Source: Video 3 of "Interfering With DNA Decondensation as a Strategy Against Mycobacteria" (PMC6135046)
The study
The authors use light and electron microscopy to examine how DNA is arranged inside mycobacteria under stress such as antibiotics or starvation, and how this relates to survival.

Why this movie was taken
To follow single living bacteria during antibiotic exposure. Mycobacterium smegmatis (mc2 155, probably) is treated with fusidic acid, which blocks protein synthesis, and stained with the LIVE/DEAD BacLight kit. Green (Syto9) marks nucleic acid in bacteria scored viable; red (propidium iodide) marks bacteria scored inviable because their cell envelope is no longer intact. Single panel, widefield fluorescence. Imaging began about 5 min after drug addition; the legend gives t = 0 to 28 min at 5 min intervals, which does not fit the 30 frames, so the frame interval is unsure. No scale bar or clock is visible in the supplied frames.

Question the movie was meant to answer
How is DNA distributed in individual bacteria over time after the drug, and is this related to their viability?

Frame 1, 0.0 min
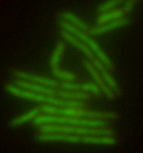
These mycobacteria still have envelopes that exclude propidium iodide about 5 min into fusidic acid: every rod carries Syto9 signal, and none shows clear propidium iodide staining. *Mycobacterium smegmatis* grows by adding wall at its poles, beneath a waxy mycolic-acid outer layer that probably helps hold these rods side by side in bundles. Some rods show dim gaps along their length, which may be septa or the abutting poles of sisters, and the sharply bent one is probably a pair still hinged together after the snapping division known in mycobacteria.

Inside each cell, the chromosome normally shares the cytoplasm with ribosomes translating mRNA. Fusidic acid traps elongation factor G on the ribosome and stalls protein synthesis; it does not attack DNA or the envelope directly. In *E. coli*, translation inhibitors compact the nucleoid, probably because transcription, translation and membrane insertion of new proteins normally help keep it expanded. The experiment asks whether DNA here also reorganises, and whether that tracks with envelope integrity.

For now, Syto9 fills most rods nearly pole to pole, with only mild brighter stretches and no compact core. Nucleic acid thus appears spread out, although Syto9 also binds RNA and widefield blur could hide finer structure. Brightness differs between neighbours, perhaps reflecting dye uptake or nucleic acid content.

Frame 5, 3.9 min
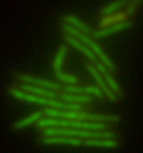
One bacterium, the short rod in the small group set apart from the main bundles, is losing its envelope barrier while its neighbours keep theirs. Propidium iodide builds up in it steadily over about three minutes as its Syto9 signal, among the brightest at the start, fades. Gradual entry suggests a leak that lets dye through slowly, rather than sudden lysis, and the rod keeps its shape. Propidium iodide binds nucleic acid more strongly than Syto9 and can displace or quench it, so the Syto9 loss need not mean DNA loss. The dye fills the rod nearly end to end, so its nucleic acid has not visibly condensed. Since fusidic acid does not attack envelopes, this cell was perhaps already damaged, or is sensitive to dye or light.

In several intact rods, Syto9 now separates into clearer segments, notably in the long rod at the edge of the middle bundle. Nucleoids may be starting to draw together, though sharper focus could also reveal existing septa.

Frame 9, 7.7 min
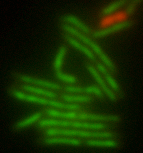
The leaking bacterium has now lost most of its barrier to propidium iodide, and the failure sped up. The dye rises modestly until about 5.8 min, then climbs steeply until it dominates the rod and almost no Syto9 is visible. A slow leak that widens would fit, probably as the membrane loses its potential and the cell can no longer repair it. The rod keeps its outline, so its wall still holds and its nucleic acid is retained. The dye now resolves into two stretches with a faint waist between them, perhaps two chromosomes or a septum. The slight propidium iodide tint on adjacent rods is most likely glow from this cell, since it forms a smooth halo without following their shapes.

In many intact rods, Syto9 draws in from the poles: the stained stretch is now typically about a tenth shorter than at the start, and the gap between the two end-to-end rods in the lowest row widens. Sharper focus should also narrow the rods, but their widths barely change, so focus alone is a weak explanation. Early nucleoid contraction as translation stalls fits; in *E. coli*, chloramphenicol contracts the nucleoid within minutes (PMC4488752). Loss of RNA from the poles could look similar.

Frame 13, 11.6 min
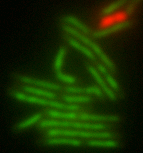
The leaking bacterium is now close to fully loaded with propidium iodide: its signal climbs quickly until about 10 min and then slows. Most accessible binding sites on its nucleic acid are probably filling, although the display also reaches its ceiling. The dye still forms two broad stretches joined at a waist, in a rod of unchanged outline. Its nucleic acid therefore stays inside, perhaps as two chromosomes, without collapsing into a compact core after the barrier failed.

The two rods flanking it show no propidium iodide line of their own, so their tint is glow, and their slight Syto9 loss may only be the missing haze from the leaker. The rod running out of view from the leaker's end is different: its Syto9 has faded by over a quarter since the start and a faint propidium iodide streak follows its path. It may have begun a very slow leak, though glow is strongest along this line.

The other rods still exclude propidium iodide. Syto9 draws in slightly further, leaving many rods about a tenth shorter in stain without narrowing, which favours nucleoid contraction over focus. The response is uneven: the long rod of the upper bundle and a shorter rod beside it have not drawn in.

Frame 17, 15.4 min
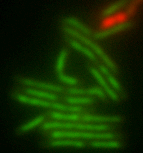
A second bacterium is now visibly losing its envelope barrier: the rod running away from the end of the leaking one and out of view. Its tint stays faint until about 13.5 min, then it gains propidium iodide clearly by 15.4 min while its Syto9 keeps fading. This is uptake of its own rather than glow, because its brighter neighbour has stopped gaining signal and the two flanking rods, just as close, do not redden with it. Their tint is therefore probably glow. Two failures in one small group could reflect shared damage or lineage, or chance.

The first leaker reached its maximum at about 12 min and has since dimmed by about a tenth. It keeps its two joined stretches, so its nucleic acid remains in place minutes after the barrier failed.

The bundled rods still exclude most dye. The long rod of the upper bundle now carries a faint propidium iodide line along its own length that the shorter rods beside it have not gained, perhaps the first sign of a slow leak. The Syto9 pattern in the other rods changes little, so the earlier drawing-in from the poles has mostly slowed.

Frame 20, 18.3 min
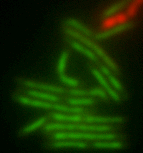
The second leaking bacterium now loses its barrier in earnest: propidium iodide climbs in every frame, from a faint tint at 15.4 min to a strong signal along its visible length by 18.3 min. Its rise is steady and only about a third as fast as the first leaker's steepest climb, so its leak is probably smaller, although part of the rod lies out of view and may be less well focused. It too keeps its rod outline and shows no compact core.

The first leaker dims by about a further tenth but keeps its two joined stretches. Bleaching or slow nucleic acid loss could explain this.

The long rod of the upper bundle is probably in a slow leak of its own. Its propidium iodide line deepens, slightly more along the half away from the leaking group, while the shorter rods beside it gain none, so glow is a poor explanation.

The other bundled rods still exclude most dye, and their Syto9 pattern is essentially unchanged. Within this interval, continued translation block has not visibly condensed their nucleoids much further.

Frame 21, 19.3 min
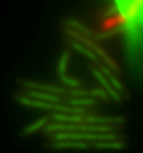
The second leaking bacterium keeps taking up propidium iodide through this minute, although a very bright, Syto9-rich mass now covers much of the leaking group. The mass appears within one frame and is most likely a stained clump of cells or debris drifting in out of focus. Nucleic acid spilled from the second leaker is a poor explanation, because the mass far outshines any rod in Syto9 and released DNA should also bind propidium iodide.

The intact rods did not lose nucleic acid. Their Syto9 drops together by nearly the same proportion, while propidium iodide does not, because the display holds the total Syto9 of each frame nearly constant and the mass takes a large share of it. Beneath the glare, both early leakers hold their propidium iodide, so neither has recovered its barrier.

The long rod of the upper bundle gains a little more propidium iodide of its own, independent of the weaker Syto9, supporting a slow leak. The other rods keep their Syto9 distribution, so no new nucleoid compaction is evident.

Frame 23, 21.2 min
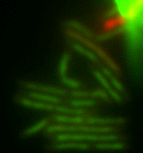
The long rod of the upper bundle is now losing its envelope barrier, making it the third bacterium to leak. It gains propidium iodide slightly by 20.3 min and more clearly by 21.2 min, while Syto9 in its neighbours stays nearly steady. Weaker Syto9 alone therefore no longer explains its tint, and glow is unlikely because the shorter rods on either side do not gain the same tint. The signal is still weak, resembling the slow opening phase of the first two leaks. It spreads along most of the rod without a compact core, so the dye is probably reaching nucleic acid that is still extended.

The failure of a rod in another bundle makes damage confined to the first group less likely. A gradual stress across the population remains possible, whether from the drug, dye or light.

The first leaker keeps its propidium iodide and rod outline. The other bundled rods still largely exclude the dye, and their Syto9 pattern shows no new nucleoid compaction.

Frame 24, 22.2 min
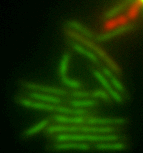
The bacteria themselves changed little in this minute; the bright mass has mostly moved away and reveals that both early leakers still hold strong propidium iodide. Neither has regained its barrier, and both keep a rod outline. The second has reached about its highest signal, and the first has dimmed by more than a quarter from its maximum, by bleaching or slow loss. The first still shows two stretches joined at a waist, so its nucleic acid remains inside and uncondensed more than ten minutes after its barrier failed. The mass left no burst or emptied cell behind, which supports a drifting clump or debris over spilled nucleic acid.

Syto9 recovers in nearly all rods at once as the mass leaves, confirming that its earlier drop was a display effect. The flanking rods remain Syto9-positive beside the leakers, consistent with glow rather than uptake.

The long rod of the upper bundle looks less tinted only because the displayed Syto9 has recovered: its propidium iodide holds the level it gained while the mass was present, so the leak has not reversed. The small curved rod beside the middle bundle now shows a weak propidium iodide line too. The other rods show no new nucleoid compaction.

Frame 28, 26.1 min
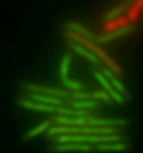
The long rod of the upper bundle continues to lose its envelope barrier: its propidium iodide deepens in every frame from about 23 to 26 min as its Syto9 fades, while the shorter rods on either side gain no line of their own, which argues against glow. Entry is still slow, without the steep climb of the first leaker, perhaps because the leak is still small. The dye runs nearly the whole length of the rod, so its nucleic acid remains extended while the barrier fails.

The bright mass has now gone. Both early leakers keep their rod outlines and substantial propidium iodide, but both are dimming, the first to under two thirds of its maximum.

Several other rods are starting to take up a little dye: the small curved rod, the detached oblique rod, one long rod in the lowest bundle and the outermost long rod of the middle bundle each develop a propidium iodide line along their own length. Others in the same field, including the rods at the lower end of the upper bundle, do not, so this looks specific to individual cells rather than a change of focus or display. The uptake is well below the third leaker's, and these rods remain Syto9-dominated. A creeping loss of barrier from drug, dye or light would fit. Nucleoids show no clear further compaction.

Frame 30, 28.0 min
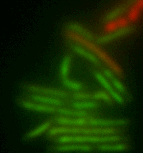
The long rod of the upper bundle keeps losing its envelope barrier: its propidium iodide deepens in each frame to 28.0 min, now somewhat faster than when the leak began, and its Syto9 continues to fade. It still fills evenly, with no compact core, so dye is probably seeping through a small but growing leak onto nucleic acid that remains extended. The two early leakers dim by about a further tenth but keep their outlines, and the first its two stretches. Bleaching, some nucleic acid loss or a slight focus drift, which also softens the bundled rods, could explain this.

The curved, oblique and long lowest-bundle rods keep the weak propidium iodide they gained, but two more frames are too short to show whether they progress to full leaks. Most rods remain Syto9-dominated after about half an hour without normal translation. Three have clearly leaked at different times and several more show slight uptake, and neither leaking nor intact rods condensed their nucleic acid into a core. Many intact rods hold the modest drawing-in from the poles, which the third leaker never showed. The oblique rod drew in yet took up dye, however, so Syto9 pattern does not clearly predict viability here, at this resolution.

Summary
Fusidic acid stalls translation by trapping elongation factor G on the ribosome. Syto9 shows where nucleic acid lies, and propidium iodide shows when the envelope stops excluding dye. At 0 min no rod clearly holds propidium iodide, and Syto9 fills most cells nearly to the poles. By 11.6 min the Syto9-stained stretch is typically about a tenth shorter in many intact rods, then changes little. The rods do not narrow as they shorten and some do not shorten at all, so focus alone is a weak explanation.

Three rods clearly lose their barrier. The first leaks from before 3.9 min, steeply after 5.8 min, peaks near 12 min and then dims by over 40%. The second, end to end with it, fills visibly from about 14 min, perhaps after a faint earlier leak, and peaks near 22 min. The third, in the upper bundle, shows a faint line by about 15 min and fills slowly to 28.0 min. All keep their rod outlines. From about 20 min several other rods take up a little dye. The bright mass at 19 to 22 min was probably drifting material. The display keeps total Syto9 nearly constant per frame, so Syto9 brightness cannot be followed as an amount through time; Syto9 is known to bleach (PMC4337318).

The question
Partly answered. In many intact rods, nucleic acid begins spread out and becomes modestly drawn in and segmented between 0 and 11.6 min, without a compact core. Another movie of the study shows a rod whose labelled nucleic acid gathers into short separate blocks, a change not seen here. In leaking rods it stays extended, in two stretches in the first leaker. The third leaker does not draw in before its barrier fails, which hints that retraction goes with survival. However, a short intact rod beside it also stays filled, the oblique rod draws in and still takes up some dye, and across the other rods the trend is not convincing. Three clear leakers are too few, Syto9 also binds RNA, there is no untreated control, and dye exclusion does not prove regrowth.

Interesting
1. The first two leakers lie end to end and fail about ten minutes apart. They could be sisters sharing an envelope defect. Low confidence, since their lineage was not seen. Track divisions before the drug and compare failure times in sisters and unrelated cells.

2. The first leaker fills steeply, the second at about a third of that rate, and the third far more slowly for over ten minutes. Leak size, membrane potential or efflux may differ, though focus and cell content affect brightness. Several rods then begin weak uptake late, so a gradual stress may spread through the population. The uptake is fairly certain; its cause is not. Combine propidium iodide with a membrane-potential dye, and vary light dose without drug to separate phototoxicity.

3. Syto9 withdraws from the poles in many intact rods but not in the third leaker before its barrier fails. Contraction is probably real; its link to survival is low confidence and rests largely on that one rod. It could reflect an active response that failing cells cannot mount, or RNA loss. Image a HupB fusion with a membrane dye in z-stacks, with and without drug, and score regrowth after washout.

